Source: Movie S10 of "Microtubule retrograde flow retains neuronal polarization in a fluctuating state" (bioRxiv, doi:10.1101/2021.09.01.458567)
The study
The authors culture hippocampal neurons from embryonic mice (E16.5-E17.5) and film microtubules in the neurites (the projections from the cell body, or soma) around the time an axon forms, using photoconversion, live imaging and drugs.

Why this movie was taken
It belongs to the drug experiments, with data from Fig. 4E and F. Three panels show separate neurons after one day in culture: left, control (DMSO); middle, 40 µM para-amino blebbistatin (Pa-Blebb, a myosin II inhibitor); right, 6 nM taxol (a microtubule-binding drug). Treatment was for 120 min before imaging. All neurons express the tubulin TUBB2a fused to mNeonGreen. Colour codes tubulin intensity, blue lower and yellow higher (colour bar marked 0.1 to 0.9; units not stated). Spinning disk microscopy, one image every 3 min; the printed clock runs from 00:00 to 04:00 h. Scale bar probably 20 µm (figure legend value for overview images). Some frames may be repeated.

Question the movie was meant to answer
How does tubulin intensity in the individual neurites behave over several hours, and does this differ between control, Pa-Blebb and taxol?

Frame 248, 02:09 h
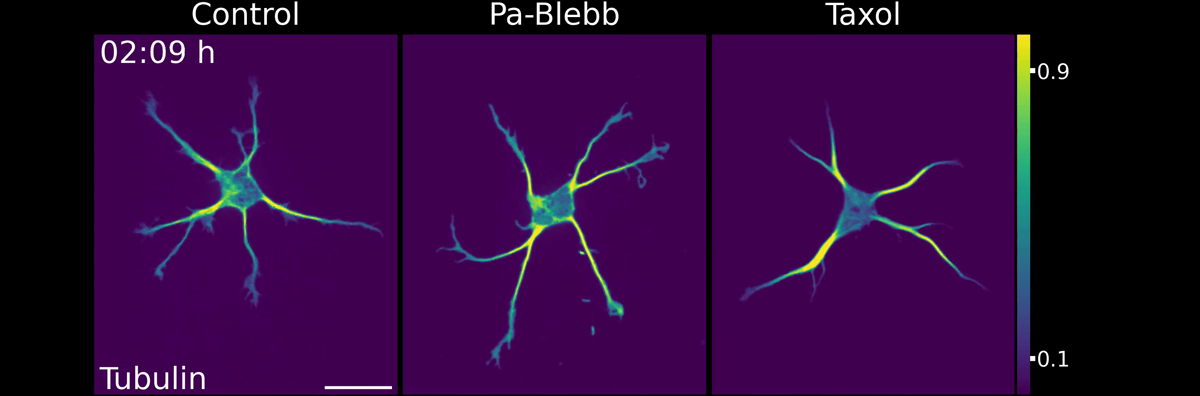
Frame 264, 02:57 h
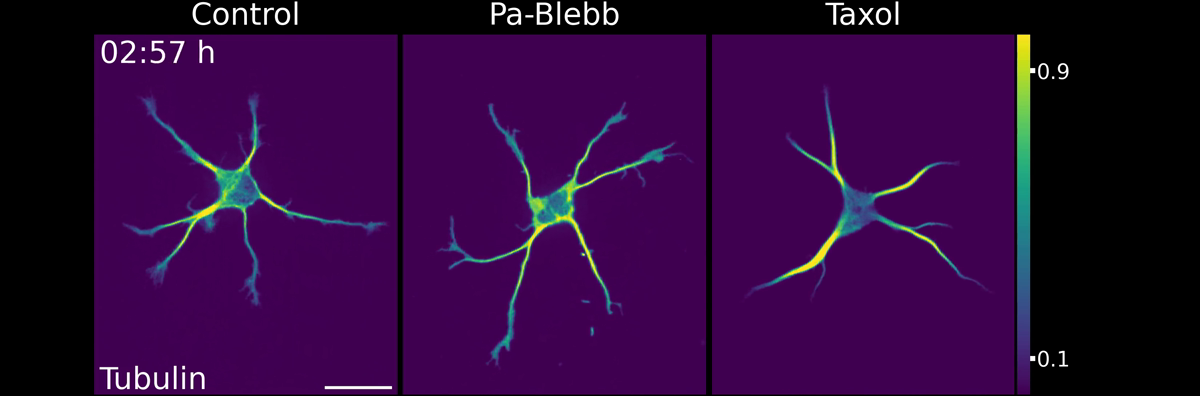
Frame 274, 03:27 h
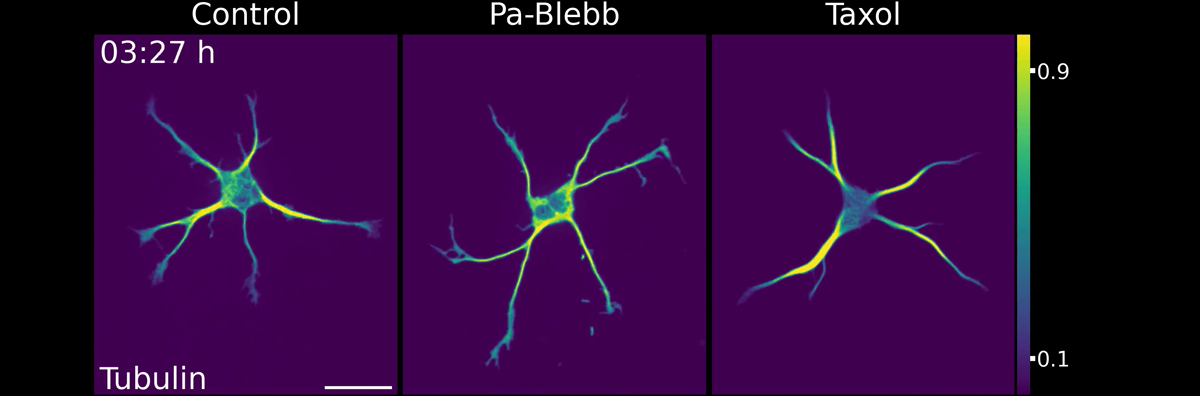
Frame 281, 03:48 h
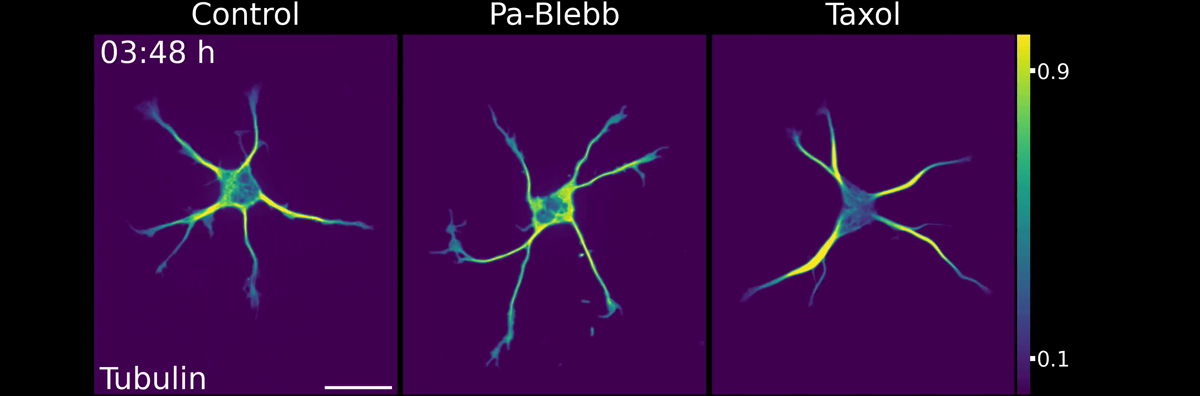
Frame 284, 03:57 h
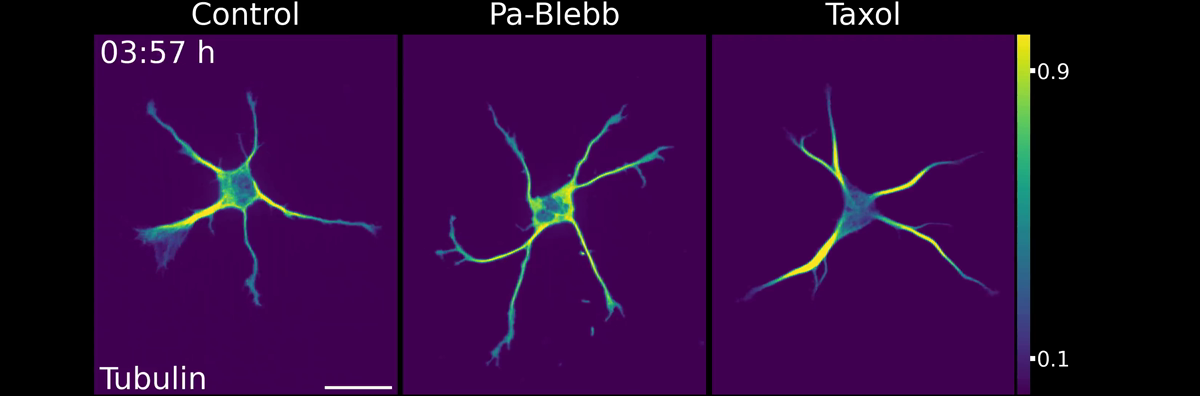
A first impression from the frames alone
Tubulin enrichment appears to fill the neurite outward, then move back from tip to base to soma over about an hour. Seen: the lower-right shaft fills from about 01:24 and its tip is rich and looped around 02:00-02:15. The tip then fades while the base stays rich, the shaft fades after about 02:54, and the adjoining soma side gains, especially from 03:15. Inference: this order looks like one tubulin load returning to the soma. If the scale bar is 20 µm, the shaft is roughly 28 µm long, so a tip-to-soma shift over about 60 min implies about 0.5 µm/min. The summary gives a similar drift for photoconverted patches in untreated neurites. Retrograde microtubule movement might therefore continue with myosin II inhibited. Local tip disassembly and separate soma growth would look similar, since total tubulin carries no identity mark.

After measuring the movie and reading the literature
Tubulin pulse fades tip first; return unproven
In one nerve cell with myosin II blocked, one neurite brightened with tubulin and then dimmed at its tip before its base while the nearby soma brightened, but one unlabelled event cannot show that the same tubulin travelled back, and the moving marks that can be seen are slower than the first reader's estimate.

The first reader saw tubulin fill one neurite of the Pa-Blebb neuron, retreat from tip to base and end in the soma, and asked whether one load had travelled home at 0.5 µm/min despite myosin II inhibition. The test that would decide this, a photoconverted mark in this neurite, does not exist in the movie. The long tip-to-base delay occurs in 1 of 6 neurites of one cell, and in none of five control neurites; the three copies in the file are one recording.

The brightness changes are real. The tip peaks at 2.3 h and the base near 2.6 h, and the tip fades before the shaft. Filling, however, starts in the middle and distal shaft, then the tip; the base thickens last, while the tip is still near its maximum. The fade has two steps rather than one retreating edge, and the tip later refills.

The soma evidence cuts both ways. The corner beside the neurite passes its earlier mean at 2.0 h, before the neurite begins to fall at 2.3 h, and the right soma keeps gaining after the neurite has levelled. Yet measured against its earlier baseline the right half as a whole brightens only from about 2.35 h, and by 2.8 h it has gained 81 units against 92 lost by the neurite. Delivery from the neurite is therefore possible for part of the gain. At the same time the left soma dims and dark lobes move and shrink on the right. I infer a somatic rearrangement, but brightness cannot prove it, and calling the lobes nuclear is an inference.

Some somaward movement is visible. A thickening near the base moves at about 0.14-0.19 µm/min and fainter marks at 0.07-0.09. They could be microtubules or changes in shape. Their speeds fit the reduced flow that the authors plot after Pa-Blebb, about 0.2 µm/min by eye (Fig. 4B), better than 0.5. In Movie S9 one of two Pa-Blebb patches shifts somaward and both fade within 10 min.

So the broader idea, that retrograde movement continues but slowly under Pa-Blebb, is supported and already in the source paper and its published version. The narrower one, a single load returning at 0.5 µm/min, is not. What is left is one density cycle described along its length, and a possible side-to-side shift of tubulin in one soma. Photoconverting the distal shaft during such a cycle, with the nucleus labelled, would separate delivery from local loss and rearrangement.

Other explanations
1. Bulk slow retrograde flow supplies a substantial part of the soma gain (no single load needed): about 25%. For: gain 81 vs loss 92 at 2.8 h with near-simultaneous onset; proximal thickening moves into the base and disappears by about 3.1 h. Against: corner rises before neurite loss, gain continues after it, and the left soma falls too.
2. One load travels tip to base to soma at about 0.5 µm/min (first reader): about 10%. For: peak order, lag 27-33 min, r = 0.70, p = 0.019 uncorrected, mass balance near 2.8 h. Against: 1 of 6 neurites; with 15 neurites tested the p value does not survive correction; base thickens before the tip fades; visible marks are 3-7 times slower; the tip peak at 0.45 h coincides with a base peak and is not followed by one after half an hour.
3. Imaging artefact: about 7%. Against: panel total varies only about 2.5-2.8 thousand, debris SD 0.35 px. For: base clipping; debris signal falls slowly (9.4 to 7.3), so mild bleaching or focus change is present.
4. Outward actin-wave-like widening (PMC4805541): about 3%. Against: the thickening seen moves somaward; no actin channel.

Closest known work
Nearest: PMC9635824 (published version, passages opened; its Fig. 7 not viewed): untreated flow 0.53 µm/min, slowed to axon level by Pa-Blebb, cycles 0.56 to 0.24 per h, and the proposal that flow drives density decreases. Same: slow flow and density cycles under Pa-Blebb. Left as new: only the position-by-time description of one cycle and the concurrent soma shift in one cell.
PMC9635826 (passages opened): photoactivated tubulin moves mostly retrogradely in stage 2 neurites, with reversals. Differs: no Pa-Blebb pulse in passages read.
PMC4805541 (passages opened): outward actin waves widen neurites and raise microtubule content. Differs: direction, and actin imaged.
PMC13538037 (passages opened): soma-centred ARP2/3 oscillator; para-aminoblebbistatin promotes extension and blocks retraction caused by soma RAC1 activation. Same: soma as organiser, same drug. Differs: passages read show no shift of tubulin between soma sides.

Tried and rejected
Withdrawn from my first version: that the soma rose 40 min before neurite loss and gained 188 vs 118; both used the trough as reference, and with a baseline the onset is nearly simultaneous and gain and loss match at 2.8 h. A single speed from half-fall times: rejected, two-step. Velocity scoring of raw kymographs peaked at zero from static texture. After static removal, Pa-Blebb peaks are somaward in 2 of 6 neurites and at zero in 4 of 6; control 0 of 5 somaward, although published control flow is faster, so this method catches only slow persistent marks and its negatives do not count. One taxol neurite of 4 peaks somaward. First control and taxol paths missed the cells. The upper-right mark is not a discrete speck and may be a moving bend. Other Pa-Blebb neurites have nominal p < 0.05 at lags of 0-6 min (4 of 5), so this p value alone shows coupling, not travel. Movie S8 not measured.

